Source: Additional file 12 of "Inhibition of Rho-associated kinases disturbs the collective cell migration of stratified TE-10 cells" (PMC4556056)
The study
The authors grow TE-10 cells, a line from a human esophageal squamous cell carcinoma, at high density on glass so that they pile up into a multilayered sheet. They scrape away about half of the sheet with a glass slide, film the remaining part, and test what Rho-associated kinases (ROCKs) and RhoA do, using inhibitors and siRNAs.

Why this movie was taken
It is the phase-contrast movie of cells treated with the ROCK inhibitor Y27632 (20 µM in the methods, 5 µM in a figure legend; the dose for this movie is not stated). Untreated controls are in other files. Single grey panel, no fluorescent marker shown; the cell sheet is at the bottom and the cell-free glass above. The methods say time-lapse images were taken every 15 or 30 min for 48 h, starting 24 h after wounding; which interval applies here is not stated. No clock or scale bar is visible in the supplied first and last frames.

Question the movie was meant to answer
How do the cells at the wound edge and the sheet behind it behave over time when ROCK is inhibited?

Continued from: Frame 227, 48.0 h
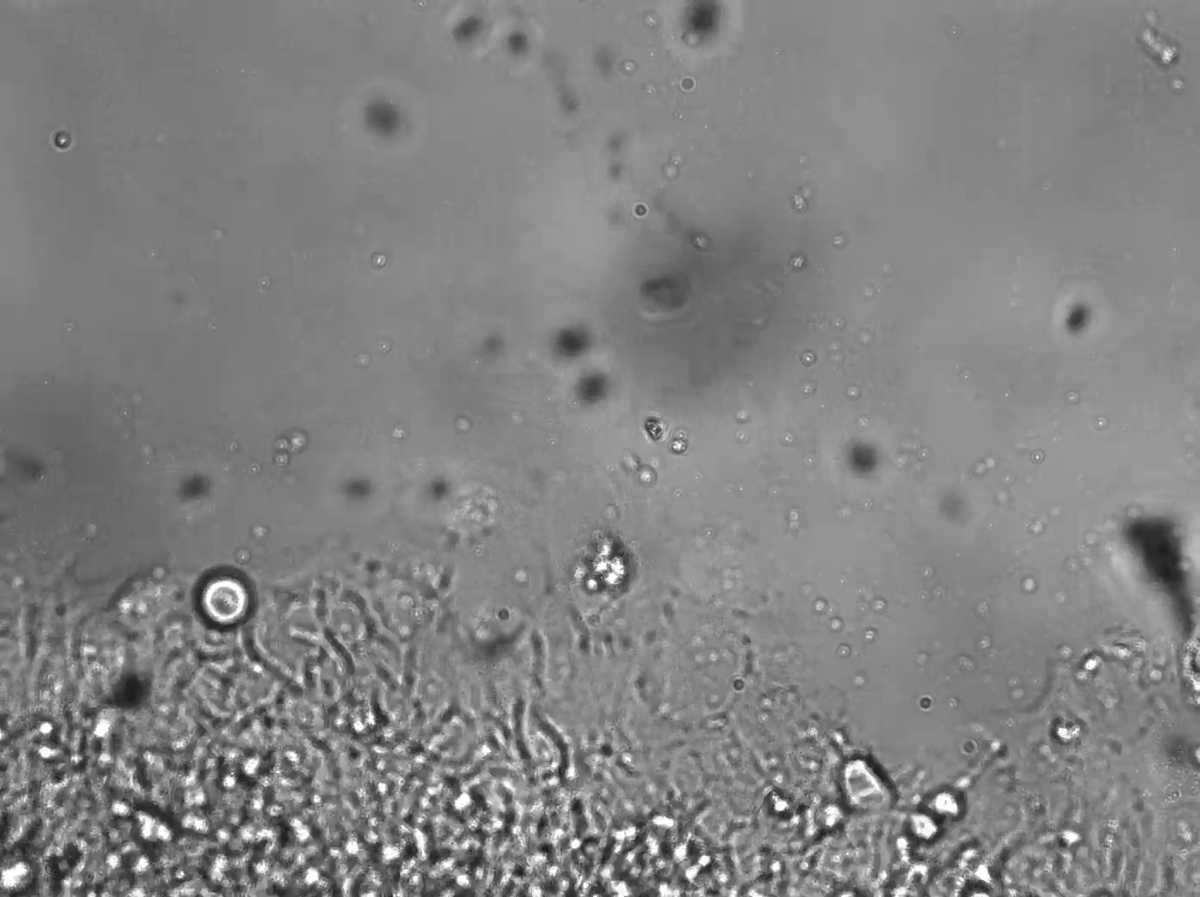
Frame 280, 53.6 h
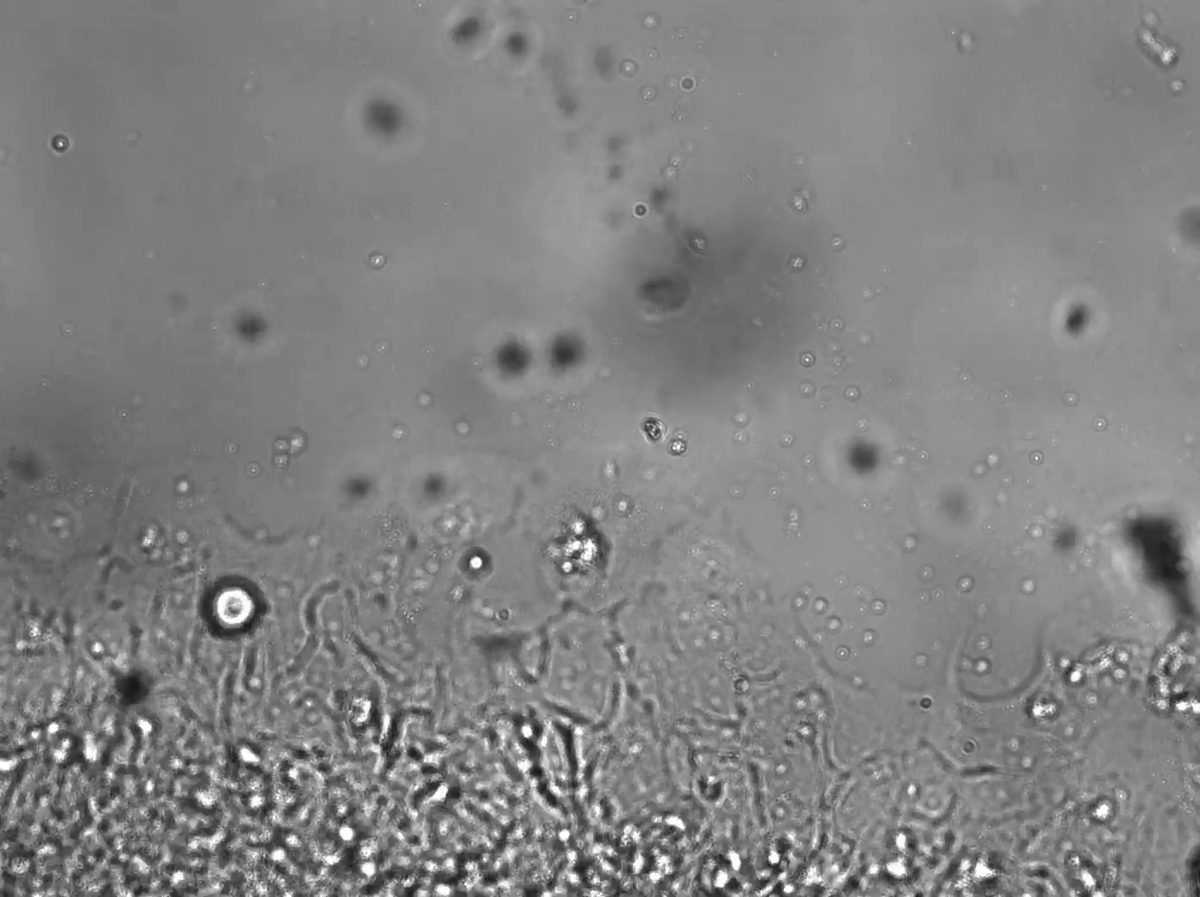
The thin TE-10 margin is advancing again as a joined sheet: its cells are flattening into broad lamellae, most clearly on the left, where granular cell layer now lies beyond the former fringe, and in the bay, whose floor has moved outward. Several new borders, visible from about 51.7 h, are smooth arcs that curve back toward the sheet between outlying points. Cells probably extend and anchor at those points by Rac-driven actin assembly, while membrane tension or residual myosin holds the stretches between them concave.

Behind the front, the cells become large and flat, with long ridges that are probably stretched borders or elongated tails. The refractile crowd still does not advance, so thinning continues to outrun movement of the thick sheet.

The rounded pairs on the right are gone by 49.0 h, consistent with respreading after division. Beside the persistent sphere on the left, a neighbour rounds at 51.0 h, splits at 51.5 h and is flat by 52.0 h. The sphere itself does not divide: in the paired H2B-GFP movie its chromosome plate lasts until about 50 h, then becomes a round, bright mass without separating. That is a metaphase of over four hours with no anaphase, pointing to mitotic arrest. A smaller bright body shifting within the margin contains a little chromatin and is probably a fragment of a dying cell.

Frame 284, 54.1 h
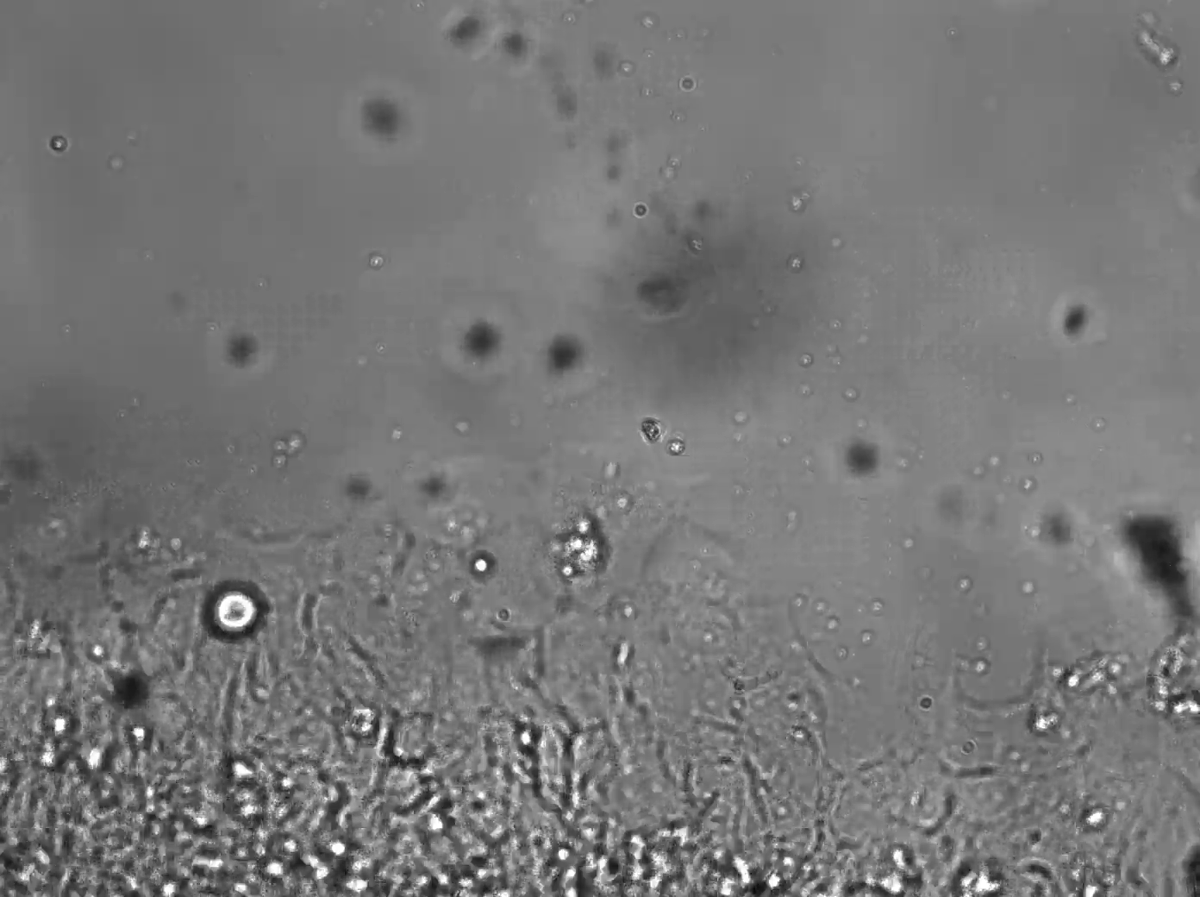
Over this half hour the TE-10 margin mostly changes shape rather than moving forward, while its cells stay joined. On the left, the concave border flattens into a nearly straight line without its floor moving outward against the fixed debris, and the U-shaped border on the right flank loses its raised sides. The anchored points flanking these arcs may have released or thinned, relaxing the curve; that would suit weakly anchored lamellae, though softer image detail here could hide such thin edges.

Beside the clustered body, a faint fan-shaped edge is now visible at the front, probably a spreading lamella driven by Rac-dependent actin assembly.

Behind the front, the looped ridge shortens to a straighter segment and the branched network breaks into separate strands, so cells are probably shifting contacts or flattening further. The spherical cell on the left remains rounded, still favouring arrest or death. The refractile crowd makes no advance.

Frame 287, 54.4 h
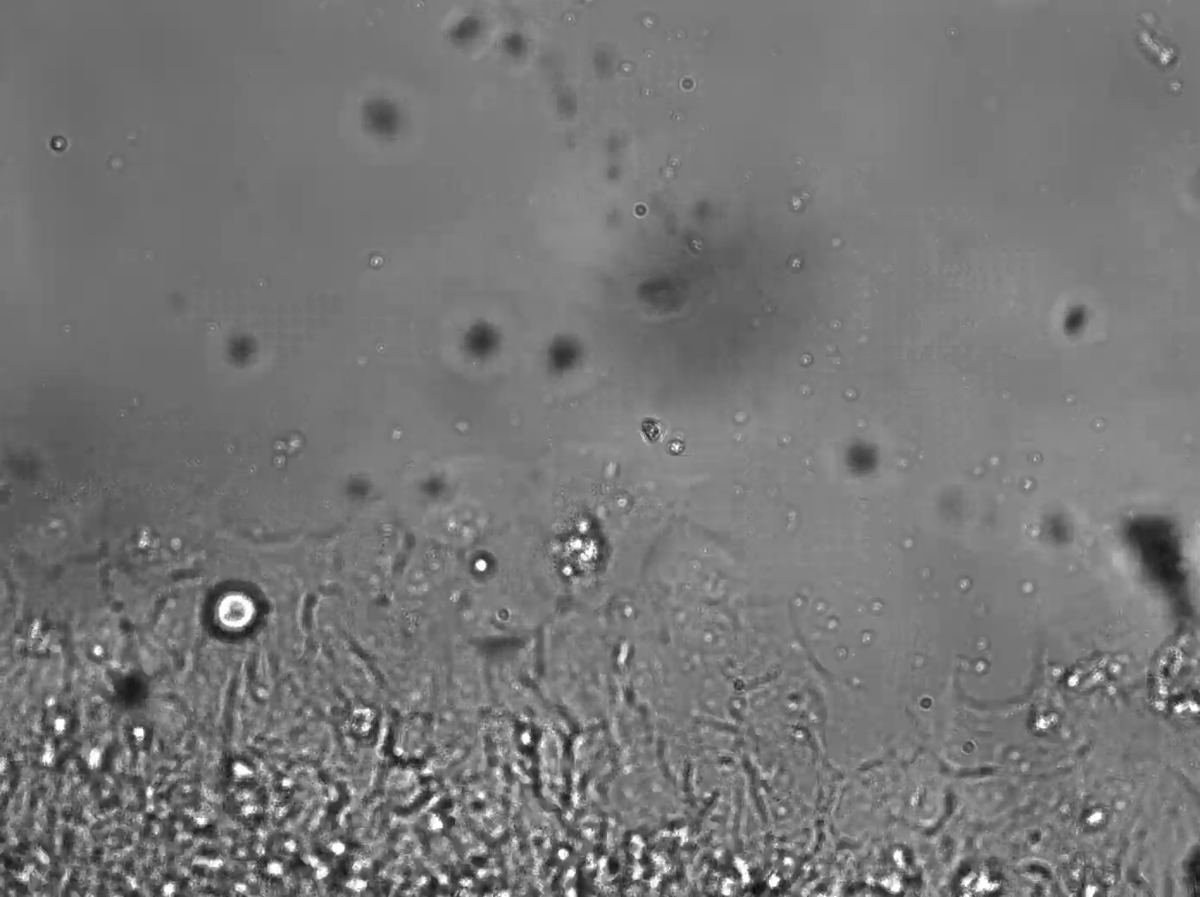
The TE-10 sheet shows no visible change over this interval: the thin margin, the straightened border on the left, the fan-shaped lamella beside the clustered body and the refractile crowd all keep their shape and place. Even the fine granules and loose particles are unchanged. Living cells, with lamellae that normally fluctuate within minutes, would be unlikely to hold so still, and these steps are shorter than the stated 15 or 30 min sampling. The same exposure is therefore probably being repeated, so the stillness is not evidence that ROCK inhibition has stopped protrusion.

For the same reason, the spherical cell on the left gains no extra support for arrest or death from appearing unchanged here. The last informative state remains a joined, thinly spread margin ahead of a thick sheet that has not advanced with it.

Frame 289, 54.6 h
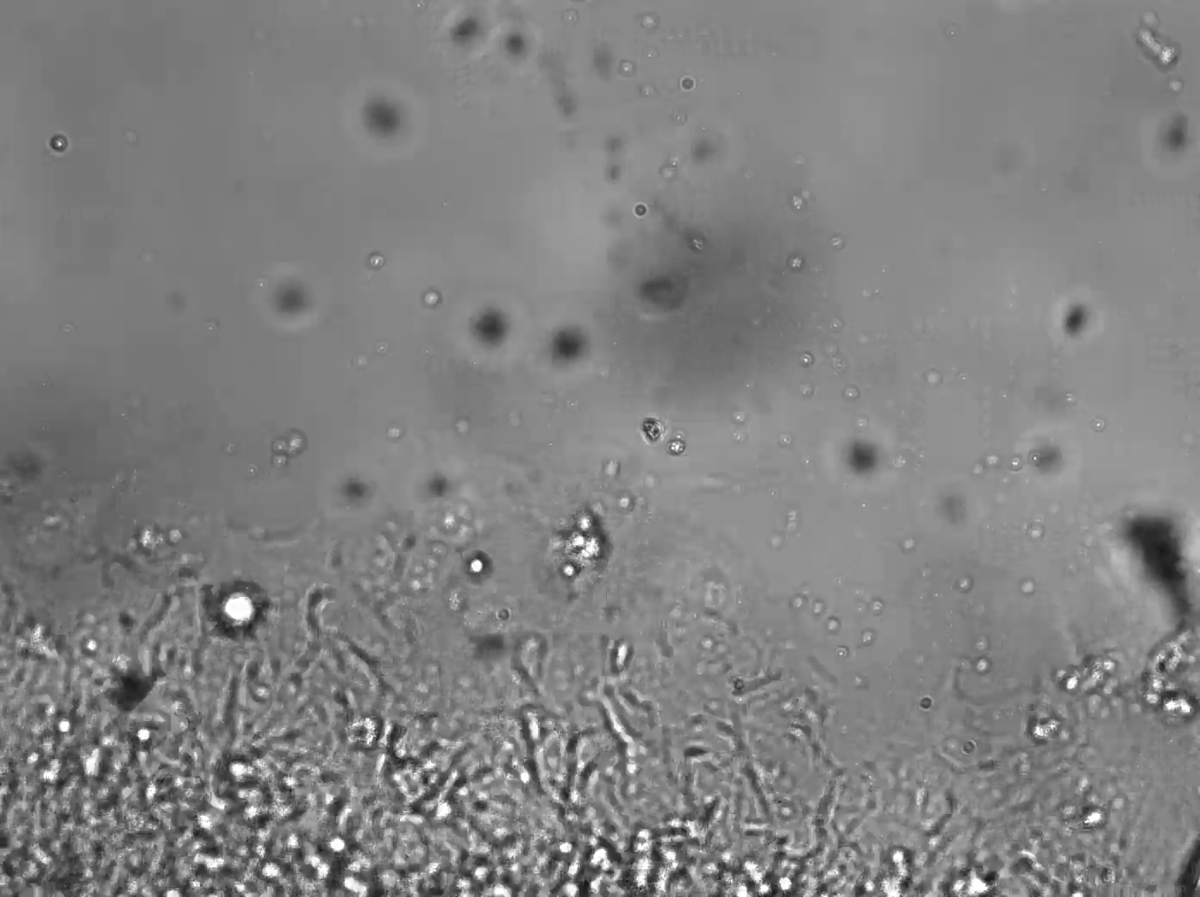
The TE-10 cells in the thin margin are again visibly shifting shape while the joined front holds its ground, which supports reading the preceding stillness as a repeated exposure. Behind the left part of the front, a short curved ridge now runs on into a longer oblique one, and toward the middle, ridges beneath the clustered body regroup into new strands. Neighbouring cells are probably sliding or changing their shared borders while cadherin junctions keep the layer continuous.

The left border stays at the same distance from fixed debris, only fainter. The fan-shaped edge beside the clustered body and the arcs on the right flank are largely lost; weakly anchored lamellae may have withdrawn, but a focus change could also hide them.

The spherical cell loses its ringed look and becomes a smaller, solidly bright body. Its chromatin in the paired H2B-GFP movie shrinks by about 30% over the same half hour and brightens, so the cell is probably collapsing rather than only going out of focus; it has still not respread or divided. The refractile crowd looks crisper without a clear advance, so its brightness alone does not show rethickening.

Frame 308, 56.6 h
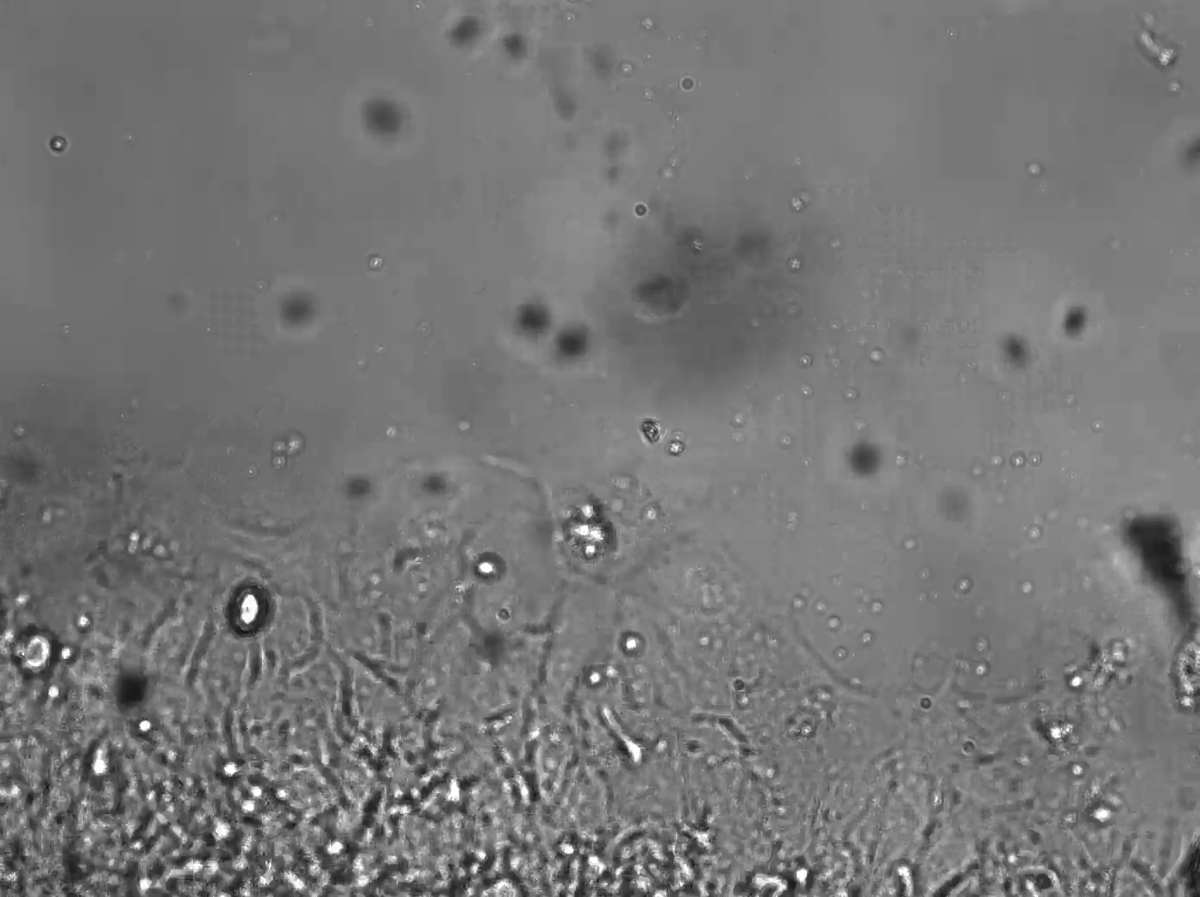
The TE-10 margin is spreading again as a joined sheet. Between the left border and the clustered body, faint edges are followed by a distinct curved lamella reaching farther over the glass, and on the right flank a smooth arc now lies beyond a fixed particle that the earlier border had not passed. Rac-driven actin assembly probably extends these lamellae, while tension between anchored points keeps the bay concave. Sharper edge contrast may help, but the passed particle supports real movement. Behind the front, ridges keep rearranging and the refractile crowd loses more ground, so thinning still exceeds advance of the thick sheet.

The long-rounded cell on the left becomes lobed and elongated by 55.2 h, then compacts to a smooth oval by 56.3 h. The paired H2B-GFP movie shows one chromatin mass throughout, now shrunk to little more than half its area at 54.1 h and brighter, with no second set. That argues against cytokinesis and for blebbing during death after the arrest; slippage, the other exit from a long mitotic arrest [PMC3006339], should instead give a spread, interphase-like nucleus. Another ringed, rounded cell appears at the far left by 56.6 h, its origin unclear.

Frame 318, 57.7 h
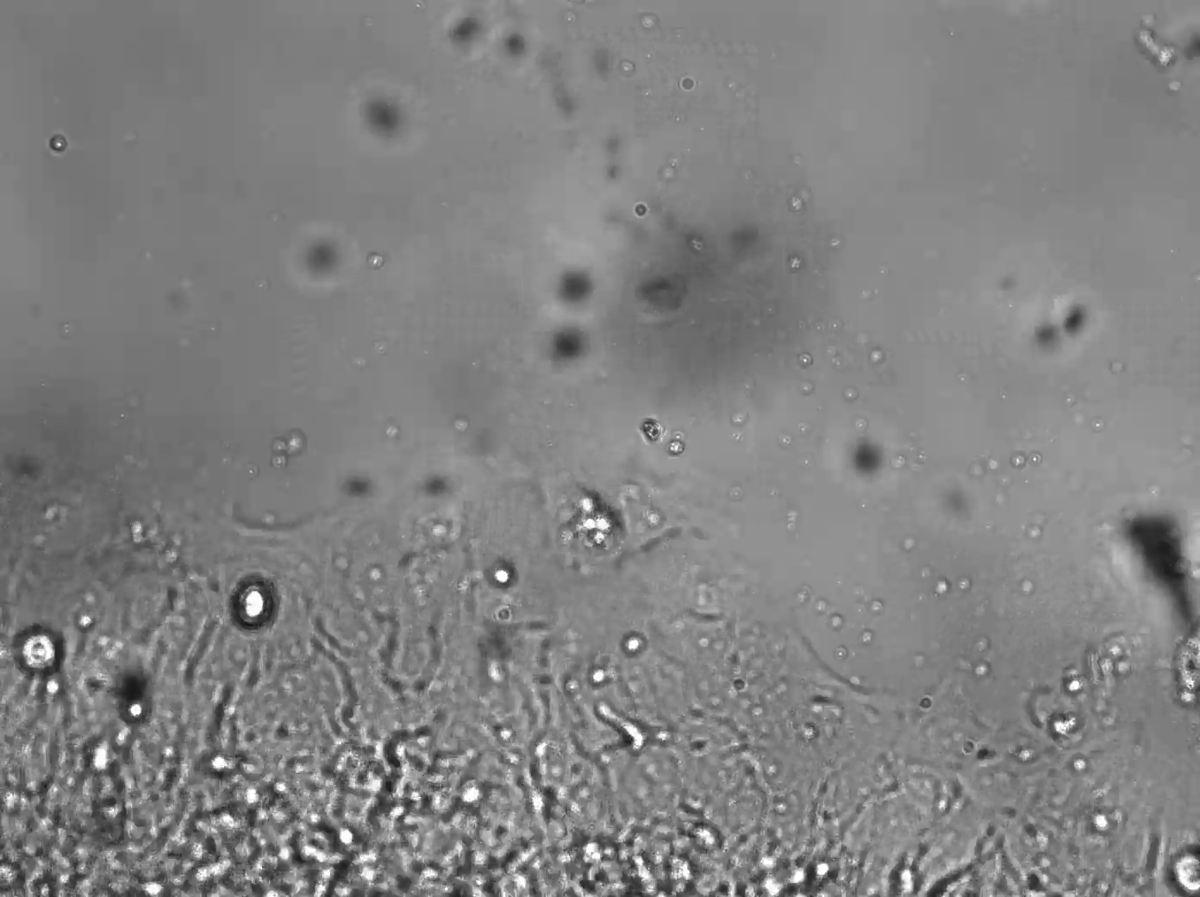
The TE-10 margin reshapes its protrusions while the joined front holds roughly the same ground. The curved lamella edge beside the clustered body vanishes by 57.1 h, but faint cell texture still lies where it stood. The cell may have flattened against the glass, or withdrawn only its raised rim, so the spreading I described at 56.6 h is not clearly consolidated there. Farther left, a concave border becomes a smooth, sharp arc without advancing, fitting membrane tension or residual myosin between anchored points; focus may add contrast. The clustered body moves outward, then partly back, while a dark oblique edge forms beside it, probably a folded border or ridge.

Behind the front, forked ridges regroup into a U-shaped loop and longer strands, so neighbouring cells keep reshaping their contacts without separating. The oval cell on the left stays compact, with the same small bright chromatin mass. Its far-left neighbour becomes rounder, and by 57.7 h the paired H2B-GFP movie shows a chromosome plate in it, so that cell is in metaphase; it has not yet divided. The refractile crowd does not advance.

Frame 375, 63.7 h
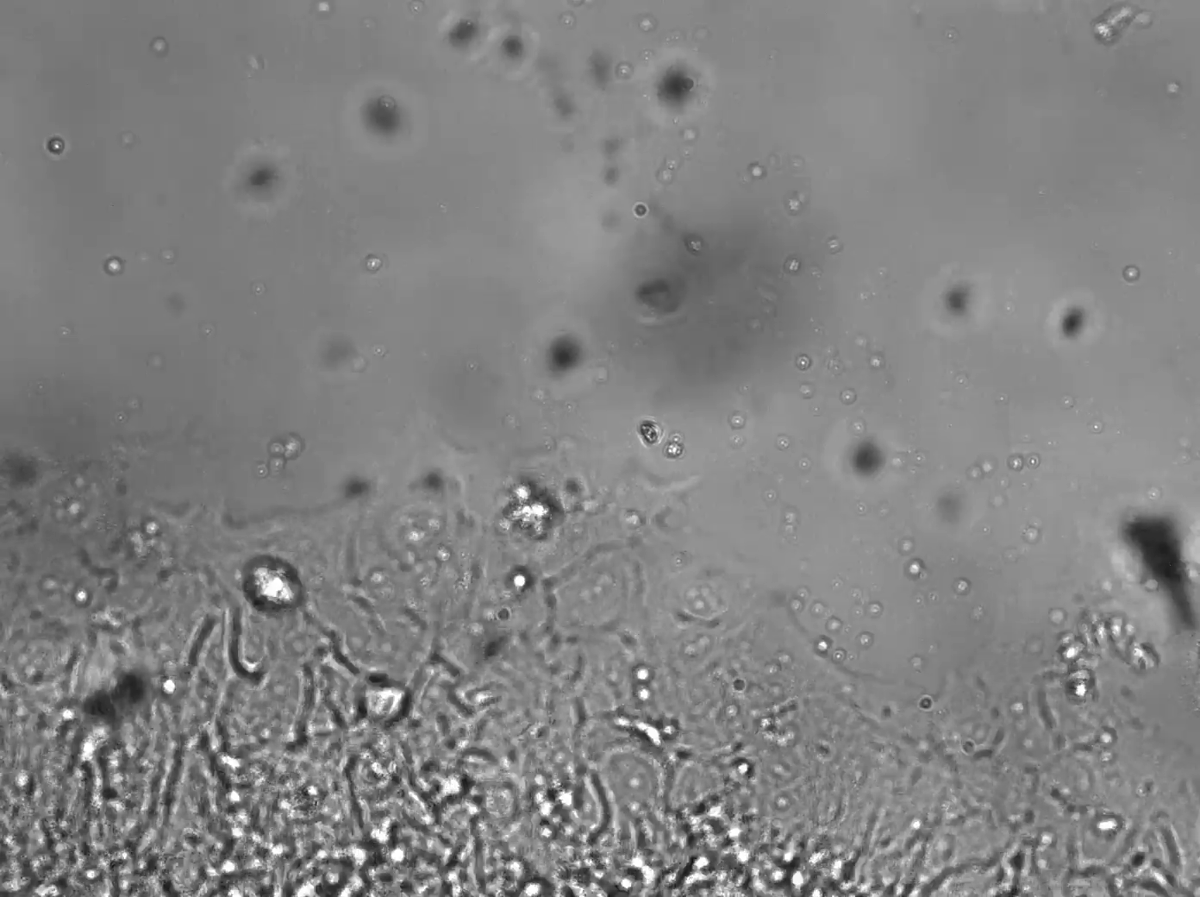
TE-10 cells in the margin keep dividing and respreading while the joined front largely holds its ground, but one division is abnormal. The flat cell carrying the clustered body shows long thin arms at 59.7 h, draws in to a blocky body at 60.2 h and is a large sphere at 60.7 h. At 61.2 h it pinches into three lobes instead of two, and it is flat by 62.8 h. The paired H2B-GFP movie shows a T-shaped chromosome plate first, then three masses, and by 63.7 h nuclei in three places, so this is most likely a tripolar mitosis. Cancer cells do this occasionally [PMC2289843], so the drug need not be the cause. The arms are probably adhesive retraction fibres that guide respreading.

Elsewhere division is bipolar and quick. The far-left metaphase cell is a pair at 58.2 h and flat by 59.2 h; a right-flank cell contracts at 58.6 h, is paired at 59.7 h and spread by 60.7 h; another pair appears briefly behind the middle of the front. Rounding and cytokinesis therefore remain possible under Y27632, perhaps through residual ROCK or other RhoA effectors.

The long-rounded cell on the left stays lobed and granular over one condensed chromatin mass, favouring death. Behind it, a cell between dark ridges holds a chromosome plate at 63.3-63.7 h.

The left concave border keeps its distance from fixed debris. Meanwhile the refractile crowd loses ground and long ridges stand out where it was, consistent with further thinning.

